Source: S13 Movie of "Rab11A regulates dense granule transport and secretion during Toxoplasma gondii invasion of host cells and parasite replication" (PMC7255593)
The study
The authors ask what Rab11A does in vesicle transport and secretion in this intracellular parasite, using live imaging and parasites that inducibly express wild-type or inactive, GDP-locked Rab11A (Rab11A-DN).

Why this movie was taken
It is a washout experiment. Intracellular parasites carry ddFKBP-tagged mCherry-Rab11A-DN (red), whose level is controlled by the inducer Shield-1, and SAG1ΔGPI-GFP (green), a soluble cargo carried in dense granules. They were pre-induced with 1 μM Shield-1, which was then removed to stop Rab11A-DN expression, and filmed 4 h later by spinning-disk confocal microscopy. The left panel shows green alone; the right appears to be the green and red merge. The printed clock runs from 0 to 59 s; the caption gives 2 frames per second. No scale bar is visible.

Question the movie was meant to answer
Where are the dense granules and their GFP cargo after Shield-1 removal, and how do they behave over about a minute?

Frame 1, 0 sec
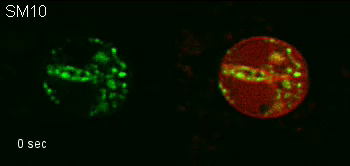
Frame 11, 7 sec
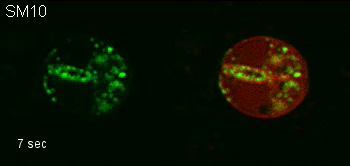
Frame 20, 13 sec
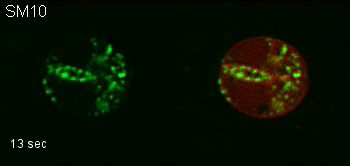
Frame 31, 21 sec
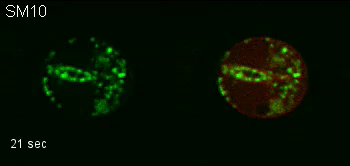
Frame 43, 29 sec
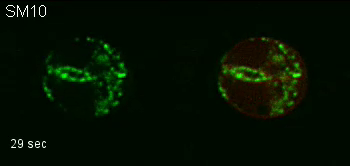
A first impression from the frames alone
The immobile GFP band lies between mCherry-Rab11A-DN lines, so it may be a separate trapped compartment and not docked granules. Seen: early in the movie the mCherry midline splits around the band, most clearly along its lower edge. The GFP beads lie inside that split and line pockets poor in both markers. The beads keep nearly the same arrangement for a minute while granules a short distance away reshuffle within seconds. Known: in earlier work this mutant gathers at an inner-membrane-complex-like structure between daughters that fail to separate. Inference: if the mCherry lines mark the facing parasite surfaces, the beads are either granules left in residual mother cytoplasm between incompletely divided daughters, or GFP already released and stuck in the vacuolar cleft. The second reading would mean some secretion has occurred into a closed space, which would change the conclusion that no release is seen.

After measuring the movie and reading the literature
Still granules line a half-finished division seam
In one Toxoplasma pair that failed to separate fully, secretory granules stay almost still for a minute along an opened-up seam between the two cells; whether they are stuck in leftover shared cytoplasm or docked from within each cell is not settled.

Toxoplasma daughters form inside the mother and separate when new plasma membrane is laid between them. Inactive Rab11A blocks that step and dense-granule secretion. In this washout movie a beaded GFP band lies along part of the seam between two parasites. Are these docked granules or a trapped compartment? In this one vacuole the stillness is secure; the compartment is not proven.

What counts against it comes first. Deciding which side of the red line the beads lie on needs ordering at about 1 px. At the left outer cortex, where beads should sit inside the red rim, 0 of 10 positions showed the expected order. The split red seam is seen in 1 of 2 red-labelled mutant movies: S11 is single in 12 of 13 sections.

Stillness is real. After removing 27 duplicated frames, the band correlates 0.85 at 20 s and 0.69 at 59 s, against 0.41-0.43 and 0.19-0.38 in the crowded half. Beads are re-found at 20 s in 74% of cases against 14-19%. A few do shift. It is also largely published: the authors report signal at the defective interface here and track quasi-static interface granules in S11. I measured static seam beads in S11 and in two of three S12 seams.

The geometry is the addition. The mCherry midline opens into two lines around the band. Upper red lies outside its beads in 10 of 10 sections; lower in 6-8 of 10, reversed at the left end. Red rails are wider apart than green in 8-10 of 10 sections, which a uniform channel shift cannot produce. Granules in each daughter's own cytoplasm should lie outside both lines.

The pockets are less empty than claimed: red 43-61 against 70-76 in parasite body and about 20 in an unlabelled vacuole. That leans to cytoplasm, though the answer depends on the blur assumed. Released GFP in S12 and wild-type S9 is smooth, whereas here it is beaded with dim pockets, so GFP released into one open cleft is unlikely.

The 2009 electron microscopy of this mutant shows daughters joined laterally, with IMCs apart where vesicles fail to fuse. Residual cytoplasm between IMCs is therefore my leading reading at about 45%, against 30% for docking. The source's own microscopy, with narrow seams and cytosolic granules, argues for docking.

Seen: still beads and a split line. Untested: what the red lines are, what the pocket is, and why beads stay. The claim covers this vacuole only. S11 shows that still seam granules do not require washout, so stillness alone is weak evidence for restored docking.

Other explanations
Granules docked or tethered on the cytosolic faces of both daughters, as the authors suggest (about 30%). For: S12/S13 are described as plasma-membrane accumulation; EM and S11 show cytosolic-side granules; the ~1 px ordering is not validated. Against: red rails wider than green rails; static seam beads already occur without washout in S11.
GFP already released into a vacuolar cleft (about 8%). For: persistence, enclosed shape. Against: discrete beads, unfilled pockets, pocket red above the unlabelled vacuole. GFP in many tiny sealed compartments is not excluded.
Optical or codec effect on the apparent split, or an oblique septum (about 17%). For: chroma bleed, possible sharpening, failed cortex control. Against: the split survives in the luminance estimate and runs into a single line; an oblique sheet should be filled, not hollow.
Drift, focus or repeated frames do not explain the immobility: neighbouring granules move in the same unique frames.

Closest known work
Nearest: PMC7255593 (source, opened): same band, and quasi-static granules at the same kind of interface; reads washout as docking/tethering and does not describe the split seam.
PMC2622761 (2009, opened): same mutant; EM of lateral non-separation, irregular posterior IMC, IMCs apart, unfused vesicles, central cytoplasmic mass later. Differs: fixed cells, no GFP cargo, dense granules said to be unaffected.
PMC11377541 (passages read): conjoined parasites in one plasma membrane; other genes, no dense-granule imaging in passages read.
PMC10857790 (passages read): dense granules secrete at IMC gaps; docking never caught live.
PMC10079086 (passages read): Rab11A vesicles need SNAREs to fuse at annuli; GRA secretion normal there.
Left as new: only the split mCherry seam around the static beads, in one vacuole.

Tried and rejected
Cortex control for ordering: came out against (0 of 10 left-cortex positions in the expected order). A sideways channel shift or granules outside the main red layer could explain it; not resolved. Repeated frames: removed, immobility contrast remains. Uniform channel shift: cannot widen red rails relative to green. Chroma bleed as sole source of the split: luminance estimates keep it but weaken the lower side. Red bleaching by compartment: all regions lost 45-54% by the 20th unique frame, uninformative. S12 diagonal seam near chance at long lag. Cannot be run here: membrane markers, photobleaching of beads, selective permeabilisation, EM of this vacuole.

